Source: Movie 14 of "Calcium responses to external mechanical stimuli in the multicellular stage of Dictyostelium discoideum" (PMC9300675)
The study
The authors image cytosolic calcium through development of the social amoeba Dictyostelium discoideum, from aggregating cells to the migrating multicellular body (slug), and test whether mechanical stimuli affect calcium in slugs.

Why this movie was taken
It is one of a pair of micropipette tests, one at the slug tip and this one at the posterior region. A slug on a piece of agar under liquid paraffin is pricked by hand with a glass microcapillary (1 µm tip) on a micromanipulator. The cells express the calcium sensor GCaMP6s (green, brighter when calcium rises); they appear to be otherwise wild type, though the movie legend does not state the strain. Left: DIC image. Right: GCaMP6s fluorescence of the same field, by epifluorescence. According to the matching figure, the anterior faces the bottom. Images are 15 s apart; the printed clock (min:s) runs from 00:00 to 10:00. Scale bar 100 µm.

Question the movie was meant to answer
Does calcium in the slug change when its posterior region is pricked, and if so when, where and how strongly?

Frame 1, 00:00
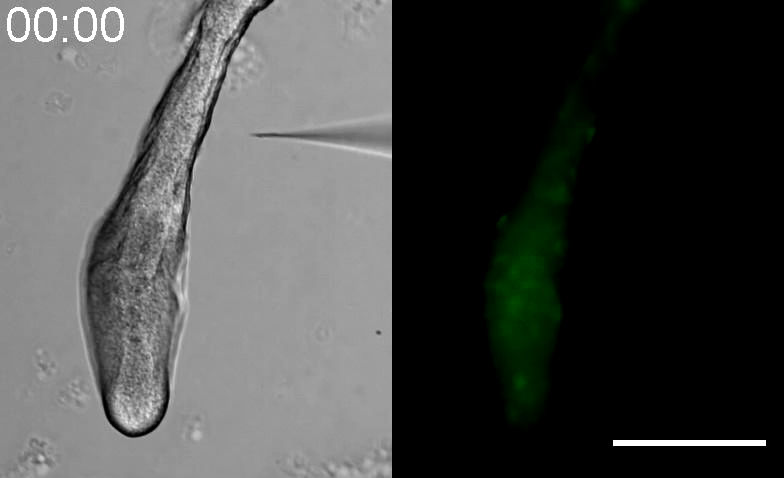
The slug is a migrating body of formerly solitary amoebae that aggregated and now move as one organism inside a sheath of cellulose and protein. From other work, prestalk cells occupy roughly the front fifth and organise movement through cAMP waves that start in the tip (PMC6478855), while mostly prespore cells fill the rest, with scattered anterior-like cells among them. In single Dictyostelium cells, shear-flow sensing is thought to rely mainly on calcium entry, with the channel PKD2 needed and the IP3-receptor-like protein IplA contributing little (PMC3919814); IplA does add to the calcium rise after larger membrane wounds (PMC5964096). Whether a local poke to the rear of the slug raises calcium, and whether neighbours relay it, is the question here.

At present the slug is intact and unstimulated. Its rounded tip leads, the body swells behind it, and the rear narrows into a long tail that leaves the field; the pale margin along the flanks is probably sheath or the paraffin–water boundary. The microcapillary stands clear of the narrow posterior, about 30 µm away. GCaMP6s is dim throughout, so calcium is probably near rest, with a few slightly brighter spots, including one close to the tip and one on the posterior flank facing the capillary, that may be individual cells with raised calcium. The stronger signal in the wide region need not mean higher calcium, since epifluorescence sums light through thicker tissue.

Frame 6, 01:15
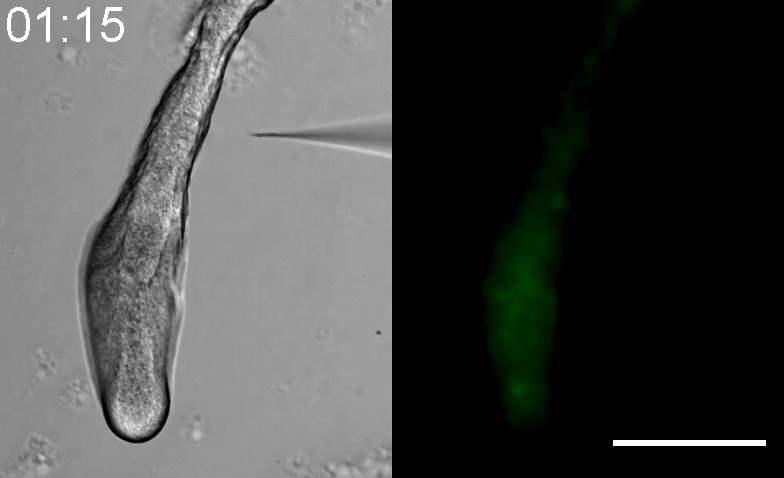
The slug is still unstimulated and is creeping forward, so this interval gives the calcium baseline. Its tip advances about 4 µm in 75 s, slow for a slug, while the narrow rear keeps its shape and the capillary remains clear of it. The push probably comes from many amoebae crawling against one another and the sheath, coordinated by cAMP, though neither is visible here.

GCaMP6s stays dim, with no wave or tissue-wide rise. One small spot in the broad part of the body brightens at 00:45 and is gone by 01:00, probably a brief spontaneous calcium rise in one or a few cells that neighbours did not relay; at 15 s sampling, faster events could be missed. By contrast, the spot behind the tip persists and moves forward roughly with it. It could be a cell with lasting high calcium, but more sensor or a shallower position would look similar. Any response to pricking must stand out from this low, patchy activity.

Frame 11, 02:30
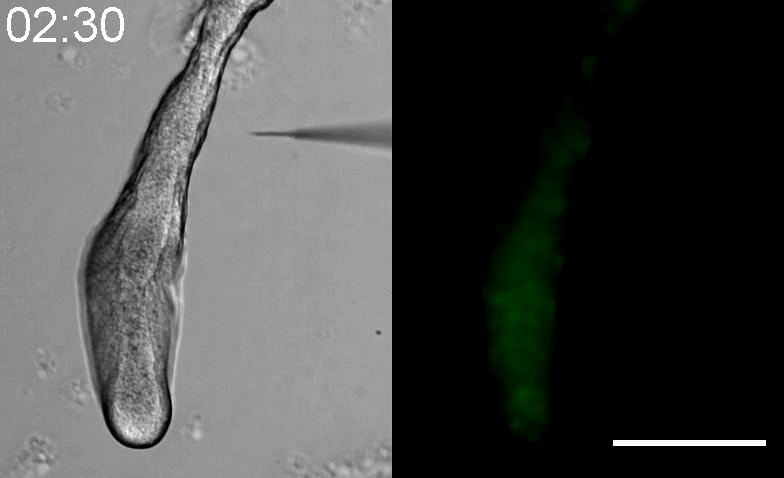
The slug is still at rest, creeping forward with only sparse, local calcium activity. Its tip gains about another 4 µm, and the narrow posterior neither dents nor bends. The capillary tip stays about 28 µm clear of it; only the look of the shaft changes by 02:30, probably because the capillary is being refocused or repositioned before the prick.

GCaMP6s shows no spreading rise. A small spot at the tip brightens at 01:45 and has faded by 02:00, and another in the upper part of the broad body appears at 02:15 and is gone at 02:30. Both fit spontaneous calcium rises in one or a few cells. A thin patch on the posterior flank facing the capillary also brightens at 01:45 and fades over the next frames. A patch at almost the same place was about as bright at 00:00 and then dimmed, and the capillary never closes the gap, so this is probably a site that flickers spontaneously rather than a response to touch. The spot behind the tip dims around 02:00 and returns, so it may fluctuate rather than hold steadily high calcium.

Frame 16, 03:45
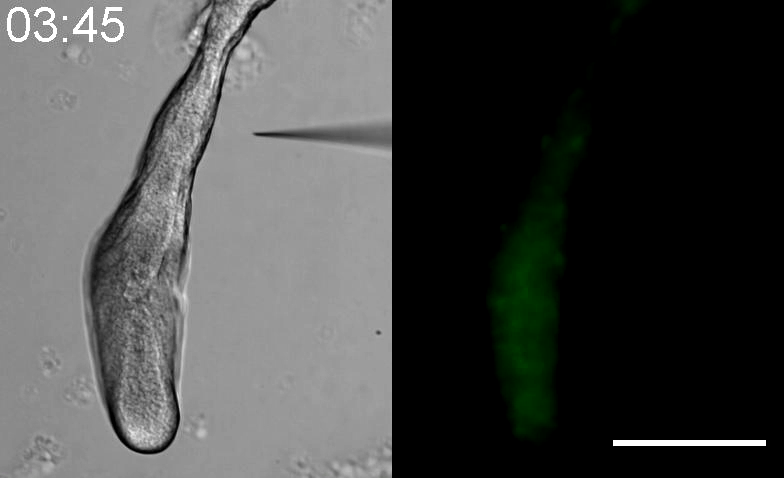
The slug is still unpricked as far as the frames show, and its calcium activity stays local. Its tip gains roughly 4 µm, the same slow pace as before, while the cell texture inside the broad body keeps changing, fitting amoebae rearranging within a nearly unchanged outline. The sideways step between 03:30 and 03:45 is not migration, because debris on the agar moves with the slug.

GCaMP6s brightens in a small spot in the forward part of the narrow posterior at 03:00 and fades by 03:15, probably another spontaneous rise that neighbours do not relay. The bright spot just behind the tip loses its distinctness, further weakening the idea of a cell with lasting high calcium.

At 03:45, small spots brighten across the narrow posterior at the level of the capillary. The capillary is still about 27 µm clear of the slug and the flank is undented, so these may be spontaneous too, but their timing with the agar shift leaves a brief mechanical disturbance between frames possible. No rise has spread so far.

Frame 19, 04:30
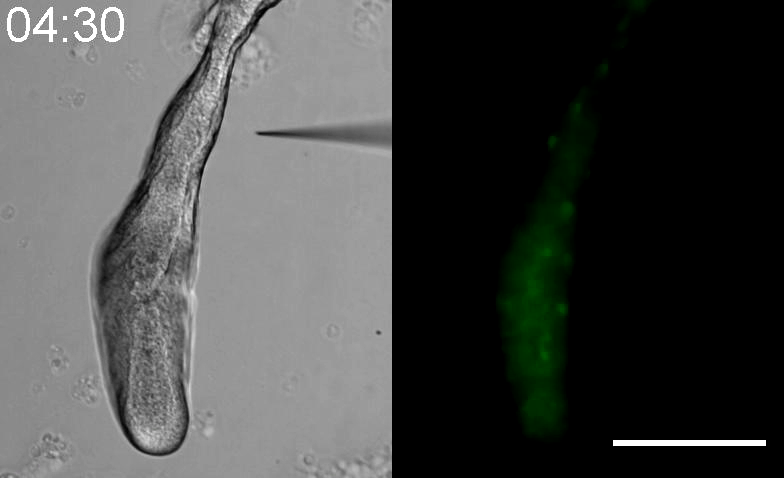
The slug's scattered calcium activity increases before any visible prick, but each rise remains confined to one or a few cells. The spots across the narrow posterior at 03:45 have largely faded by 04:00, so they were brief and started no wave. At 04:00 GCaMP6s brightens at the flank of the broad body away from the capillary; by 04:15 spots appear along the opposite flank and near the tip, and by 04:30 many mark the broad body, both flanks of the narrow posterior and the tail.

This spread of sites looks like many cells firing independently rather than a signal relayed from one point. The flank is undented, but the agar keeps drifting and carries the slug toward the almost stationary capillary, narrowing the gap from about 27 to 23 µm. Mild whole-slug disturbance could therefore contribute, as could spontaneous fluctuation; a small focus change could also sharpen the spots. Against the debris, the tip gains about 3 µm in 45 s, an unchanged pace. The pre-prick baseline is therefore less quiet than it first seemed.

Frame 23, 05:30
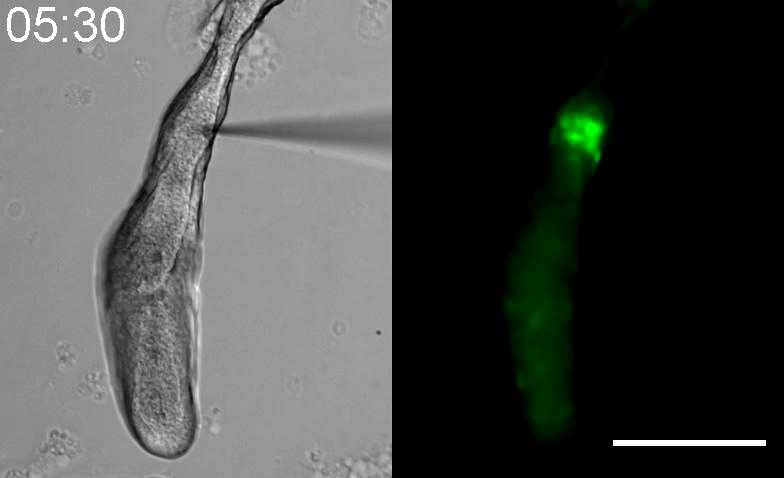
The slug's posterior cells respond to the prick with a strong, local calcium rise. At 05:00 the capillary is still clear and the earlier scattered spots have mostly faded; at 05:15 its end lies at least 12 µm inside the outline of the narrow posterior, and GCaMP6s there is already far brighter than any spontaneous spot in this slug. The response therefore began within 15 s of contact.

By 05:30 the bright patch has filled in toward the opposite flank, to some 35 µm across, so more cells have joined. The capillary shaft does not advance between these two frames, so a continuing push does not explain the growth well. Later cells may respond with a delay to the first deformation, or receive a short-range signal from their neighbours. Calcium probably enters through mechanically opened channels, membrane tears, or both, perhaps with store release; the frames cannot separate these.

The patch ends abruptly toward the broad body, which stays dim, so no slug-wide wave has followed. The tip still creeps forward, so migration has not visibly stopped.

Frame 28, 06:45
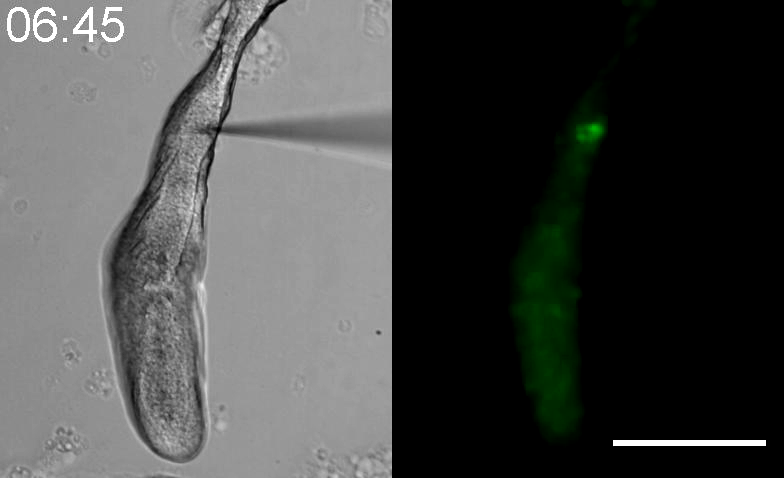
The posterior cells take their calcium response to its peak and then largely shut it down, although the capillary stays in place. At 05:45 GCaMP6s is brightest and the patch has grown, mainly tailward, to about 50 µm along the body. The shaft has not advanced since contact, so these extra cells joined late or by short-range relay rather than through a deeper push. By 06:00 the patch breaks into separate bright cells, the outer ones fade by 06:15, and at 06:30 to 06:45 only a focus under 20 µm wide remains at the capillary.

Recovery despite continued contact suggests that most cells respond to the change in force rather than to steady pressure, with calcium pumps probably clearing the rise; one, PAT1, sits in the plasma membrane and contractile vacuole (PMC1513554). Single Dictyostelium cells close small membrane wounds within seconds (PMC5964096), so the cells that stay bright probably feel continuing strain or are torn repeatedly.

A few spots in the flank ahead and in the broad body resemble the earlier baseline, so no wave runs forward. The slug tip gains about 4 to 5 µm, so migration continues.

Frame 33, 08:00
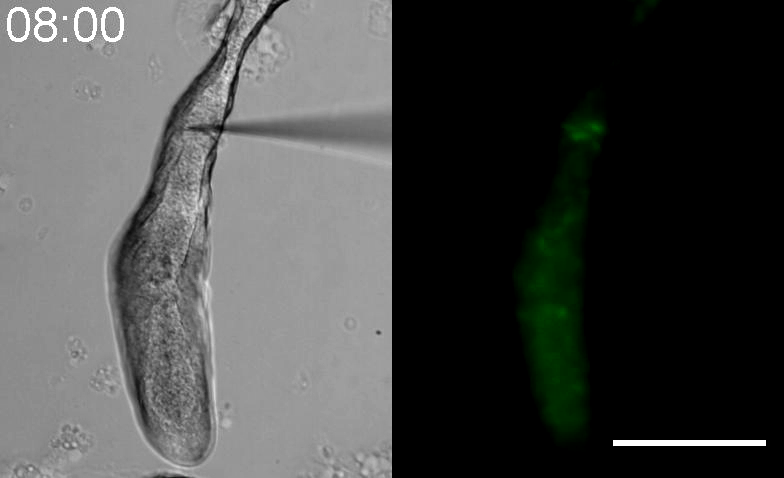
The posterior cells keep a small calcium focus at the capillary, and a few more then brighten although the capillary is not visibly pushed in further. From 07:00 to 07:30 GCaMP6s at the contact site fades slowly, so these cells recover far later than those around them, fitting continuing strain better than a single tear, since small wounds close in seconds in single cells. From 07:45 cells brighten weakly toward the opposite flank, and by 08:00 they form a band about 25 µm wide along the capillary, while the original focus keeps dimming.

The end of the capillary becomes sharply visible at this time, reaching about 23 µm inside the flank, but its shaft outside the slug does not advance. The end has therefore probably changed height or tilt, or come into focus, rather than gone deeper. The agar also keeps drifting toward the capillary and may be pressing the slug against it. Either could strain new cells, but the trigger is not resolved.

Single spots in the tail (07:00), near the slug tip (07:30) and in the broad body come and go without forming a front, as in the baseline. The slug tip gains about 2 to 5 µm, so the slug keeps migrating while its rear is held at the capillary.

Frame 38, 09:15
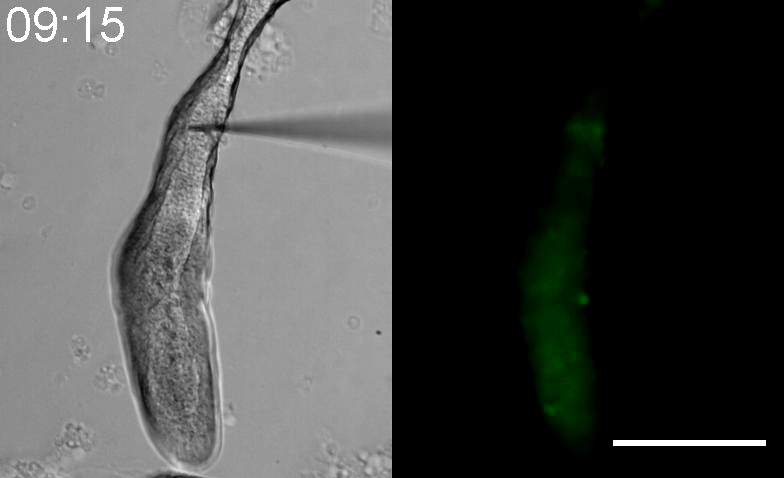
The posterior cells take their second calcium response to a peak and then clear most of it while the capillary stays in. GCaMP6s at the contact site brightens sharply at 08:15, and the patch covers only about 20 µm along the body, against about 50 µm the first time, so fewer cells join. From 08:30 it fades as separate cells, leaving a dim band by 09:15.

The rear can thus respond again about three minutes after the prick, so its cells have not been exhausted. The shaft stays nearly still throughout. The capillary's end looks blunter from 08:15 to 08:45 and is sharp again from 09:00, which may reflect small changes in height or tilt that strain nearby cells; yet its reappearance at 09:00 brings no new rise. A fresh local disturbance is therefore likely but not shown, and a spontaneous repeat is possible. Recovery argues against large, unsealed membrane tears.

A spot on the capillary-side flank of the broad body appears at 08:30 and is still bright at 09:15, near a site that was also bright around 04:30 and 07:00; another appears near the slug tip at 09:15. With dim tissue between them and the wound, neither looks like a relayed wave. The slug tip advances by no more than about 3 µm and by 09:15 is almost touching a dark body on the agar ahead, which may obstruct it.

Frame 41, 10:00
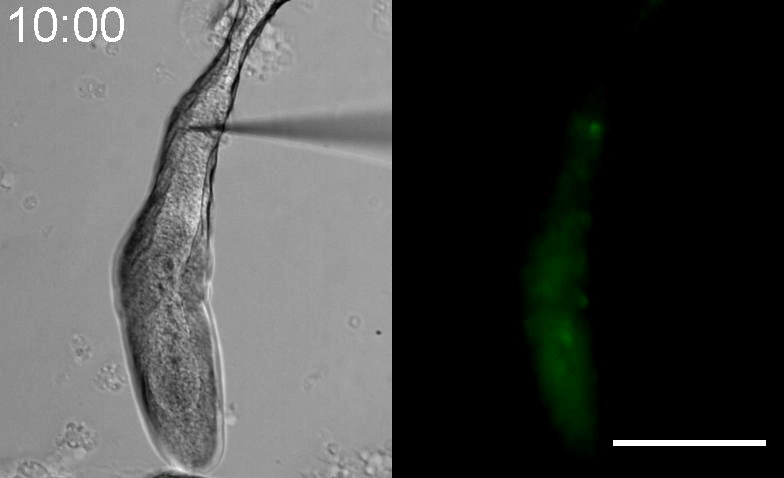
The posterior cells finish clearing most of their second calcium response while the capillary stays in place. The dim GCaMP6s band across the narrow rear breaks up by 09:30, and by 10:00 little is left but a spot a few micrometres wide along the capillary, on the side where it enters. One or a few cells there probably still feel strain or are injured repeatedly, while pumps have restored their neighbours.

Further forward, the spot near the slug tip fades by 09:30 and the flank spot dims by 09:45, so both were transient. Other spots appear in the front half of the broad body without forming a front, as in the baseline. The tip, now against the dark body ahead, advances too little to judge, but the cell texture keeps changing, so cells are probably still moving.

Overall, pricking the rear raised calcium strongly within 15 s. A second, smaller rise followed about three minutes later without a visible further push. Both responses stayed local and largely recovered, with no visible slug-wide wave.

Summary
The slug is a collective of amoebae crawling together inside a sheath. From 00:00 to 05:00 it crept forward at about 3 µm/min, and GCaMP6s showed only brief calcium rises in one or a few cells, most numerous around 04:30. Neighbours did not visibly relay them. From 03:45 the agar drifted and carried the slug toward the capillary.

At 05:15 the capillary was inside the narrow posterior, and cells there already had strongly raised calcium. The patch filled toward the opposite flank by 05:30 and peaked at 05:45 over about 50 µm of body length, although the shaft did not advance after contact. It then broke into separate cells and shrank to a small focus by 06:45. Cells along the capillary brightened again from 07:45, peaking at 08:15 over about 20 µm and largely recovering by 10:00. The shaft did not go deeper; only the look of its end changed.

Probably, deformation or small membrane injuries let calcium in, perhaps with store release, and pumps then removed it. The slug kept advancing through both responses until its tip met a dark body near 09:15, after which its advance was too small to judge.

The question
Yes: pricking the posterior raises calcium there. The rise appears between 05:00 (capillary clear) and 05:15 (contact), so within 15 s, and is far brighter than any spontaneous spot in this slug. It starts at the contact site, spreads across the narrow rear and mainly tailward, peaks at 05:45 and mostly fades within a minute. A second rise, about 15% of the first in summed signal (the first is partly saturated), peaks at 08:15; its trigger is unclear. The broad body never shows a visible wave.

Unpricked slugs in the same study (Movies 10 and 11) can also burst strongly at the tip or farther back, with a sudden change of shape. One prick alone could therefore be a coincidence, but the match to contact in time and place here, and again in the tip prick (Movie 13), makes that unlikely.

The movie answers when, where and roughly how strongly clearly for this slug. It answers only partly overall: one animal, manual force, no calibration, and sampling too slow to time onset or exclude a fast, faint wave. It cannot identify the calcium source.

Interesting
First, posterior cells recover while the capillary stays in, then some respond again without a visible push. They may sense changing force, with the second rise caused by drift of the slug against the capillary or a small tilt of its end; a spontaneous repeat or renewed tearing could look alike. Moderately sure of the recovery, unsure of the second trigger. Test with controlled step, hold and ramp indentations plus a membrane-impermeant dye.

Second, the response grows for 30 s under a still capillary but stops short of the broad body. A short-range signal may die out, or cells may respond late to local strain. After the tip prick in Movie 13 the bright front moved about 80 µm rearward over the next two frames, farther than here, so tip and rear may relay differently; force was not matched. Movie 15 shows a rod-pressed slug still bursting on EGTA agar, though more slowly than the slug in Movie 12, so stored or residual calcium may contribute. Test with faster imaging and strain mapping, removal of external calcium, iplA-null slugs, and mosaics of responsive and non-responsive cells.

Third, scattered calcium spots multiply around 04:30, before visible contact, while the agar drifts. Slug cells may fire spontaneously or sense mild disturbance. I am unsure, since focus changes could contribute. Test by imaging untouched slugs with a calcium-insensitive reference marker, with and without measured stage movements.

